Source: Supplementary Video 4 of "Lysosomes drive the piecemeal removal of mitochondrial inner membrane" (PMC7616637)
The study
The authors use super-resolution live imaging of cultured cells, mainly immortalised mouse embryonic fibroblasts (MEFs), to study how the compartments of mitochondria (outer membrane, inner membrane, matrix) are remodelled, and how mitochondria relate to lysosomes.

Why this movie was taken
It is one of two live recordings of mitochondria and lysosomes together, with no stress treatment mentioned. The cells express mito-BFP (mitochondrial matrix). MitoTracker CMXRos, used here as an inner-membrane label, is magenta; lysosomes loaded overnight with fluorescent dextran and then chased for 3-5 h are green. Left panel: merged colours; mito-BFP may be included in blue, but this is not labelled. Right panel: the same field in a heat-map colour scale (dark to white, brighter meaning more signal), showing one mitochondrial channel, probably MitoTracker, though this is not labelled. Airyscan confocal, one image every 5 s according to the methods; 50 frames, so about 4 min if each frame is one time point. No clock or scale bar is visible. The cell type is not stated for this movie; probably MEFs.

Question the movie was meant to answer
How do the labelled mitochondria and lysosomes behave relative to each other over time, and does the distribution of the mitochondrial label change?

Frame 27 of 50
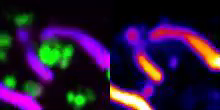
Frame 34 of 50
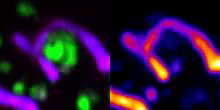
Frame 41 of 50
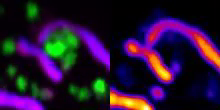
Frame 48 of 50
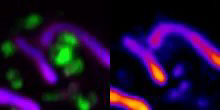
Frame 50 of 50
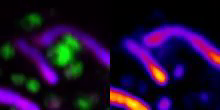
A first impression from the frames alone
A short-lived terminal bulb rich in CMXRos and poor in matrix label beside a lysosome. Seen: at frame 41 the end rounds up on a narrow neck and brightens in CMXRos, while its merged appearance shifts toward CMXRos relative to mito-BFP. By frame 43 it is a smooth, dimmer tubule. Inference: inner membrane may have bulged or herniated locally without much matrix, then retracted or been lost. The notes treat this mainly as beading; the label ratio also makes it a candidate precursor of a matrix-free vesicle. It is prominent in one displayed frame, so movement between channel exposures could produce it.

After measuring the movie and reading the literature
Dye-rich bulb is mostly a channel-timing displacement
In one frame, one end of a mitochondrion seems to swell into a bulb rich in inner-membrane dye and poor in matrix, but the dye image of the whole end is shifted about 4 pixels from the matrix image, as expected if the end moved between two colour exposures; realigning them removes most, not all, of the difference.

The tests that would settle this, raw two-channel data with exposure times and an outer-membrane label, cannot be run here. What follows rests on one event at one mitochondrial end in compressed video.

The lead was a mitochondrial end that, at frame 41, rounds up, brightens in the inner-membrane dye and looks poor in matrix label beside a lysosome. The appearance is in the file. The heat panel is the MitoTracker channel and shows a bead on a neck at frame 41 only. Tip dye rises about 1.4-fold and stays raised at frame 42 while matrix barely changes from 40 to 41. The dye-to-matrix ratio is 2.17, highest of 25 frames.

The herniation reading fits worse than simple displacement. A hernia should add dye beside an end that keeps its own. Instead dye falls at the old tip position and the whole dye image shifts about 4 px, then returns, while the matrix image does not move vertically. I simulated both. A rigid move of the previous dye image matches the observed one at r=0.952 and predicts the low in-place correlation (0.56, observed 0.55) and the dye loss (63, observed 67). Added lobes match at 0.81-0.86 and leave dye at 98-100. Large vertical mismatches occur in 2 of 25 frames, 37 and 41, in opposite directions. In Supplementary Video 3 an isolated round mitochondrion shows separated dye and matrix discs at 5 of 5 time points, 6-11 px at four and about 23 px at one. Sequential exposure with movement between channels is therefore inferred; the methods passages read give 5 s intervals but not channel order.

Several results count against a complete artefact. After equal realignment of all frames, frame 41 keeps the highest ratio, 1.28 against 0.88-1.09 in its neighbours. Simulated hernias also regain high correlation after shifting, so that test does not discriminate. The link between offset and movement is partly built in and weakens without frames 37 and 41. The matrix channel shows no bead at frame 41. Brief rounding, tilt or focus change could explain the excess; a small hernia is not excluded.

Nothing ties the event to the lysosome: the small dextran body gains no dye through frame 50. The paper's marked vesicle in this field lies elsewhere, and its panels skip this time. Herniation of inner membrane is already the paper's claim, so even a real event would add little.

Verdict: appearance partly confirmed, herniation not supported, colour shift mostly a timing artefact.

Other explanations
1. Brief beading or foreshortening of the matrix-filled end, compatible with the best explanation and possibly the source of the round outline (about 0.5 as a contributor). For: the same end is beaded with BFP in the bead around frames 20-29, and ED Fig. 6d shows beads and necks in mito-BFP. Against: BFP shows no bead at f41.

2. Inner-membrane herniation without much matrix (about 0.07). For: residual ratio of 1.28, MT rise, no BFP bead, lysosome nearby. Against: dye leaves the old tip; the lobe simulation fits worse; no dye enters the small lysosome.

3. Focus change as the only cause (about 0.08; likely contributor). For: shaft MT also falls from 107 to 96 at f43. Against: no sideways offset is expected.

4. Fixed chromatic offset or chroma subsampling (about 0.05). For: a steady x offset of about -0.5 to -3.5 px in most frames. Against: the vertical offsets at f37 and f41 have opposite signs.

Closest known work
PMC7616637 (opened): inner-membrane herniation lacking matrix, taken up by a lysosome; same labels and the same field. Differs: here the dye image of the end is mainly displaced, and no dye reaches the small lysosome. Nothing new is left beyond a timing artefact, plus an unresolved small excess of dye.
PMC4713473 (opened, passages): in Arabidopsis, an outer-membrane protrusion without matrix marker forms at a tip and pinches off within about 16 s, filmed at 10 frames per second. Same: short-lived, matrix-free tip. Differs: outer membrane, plant, pinches off.
PMC10923902 (not opened; search abstract only): herniation in BAX/BAK apoptosis; different trigger.
Searches on beading and sequential-channel motion gave no direct match.

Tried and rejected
Bleaching cannot make a two-frame rise. Repeated frames: none in the main movie; SV3 holds 9 time points for about 15 video frames each, so it was counted by time point. Blue saturation at the tip: none in f34-48. Wrong identity of heat panel: excluded.
Red-rich patch search was not discriminating: same-frame patches of 10-122 px overlap those from deliberately mixed adjacent frames (5-135 px). Wide-window registration reached its search limit in some frames, so tip-only tests were used.
Recovery of correlation after a shift was dropped as decisive, because simulated herniation passes it too.
Not runnable: raw channels, exposure timing, outer-membrane label.

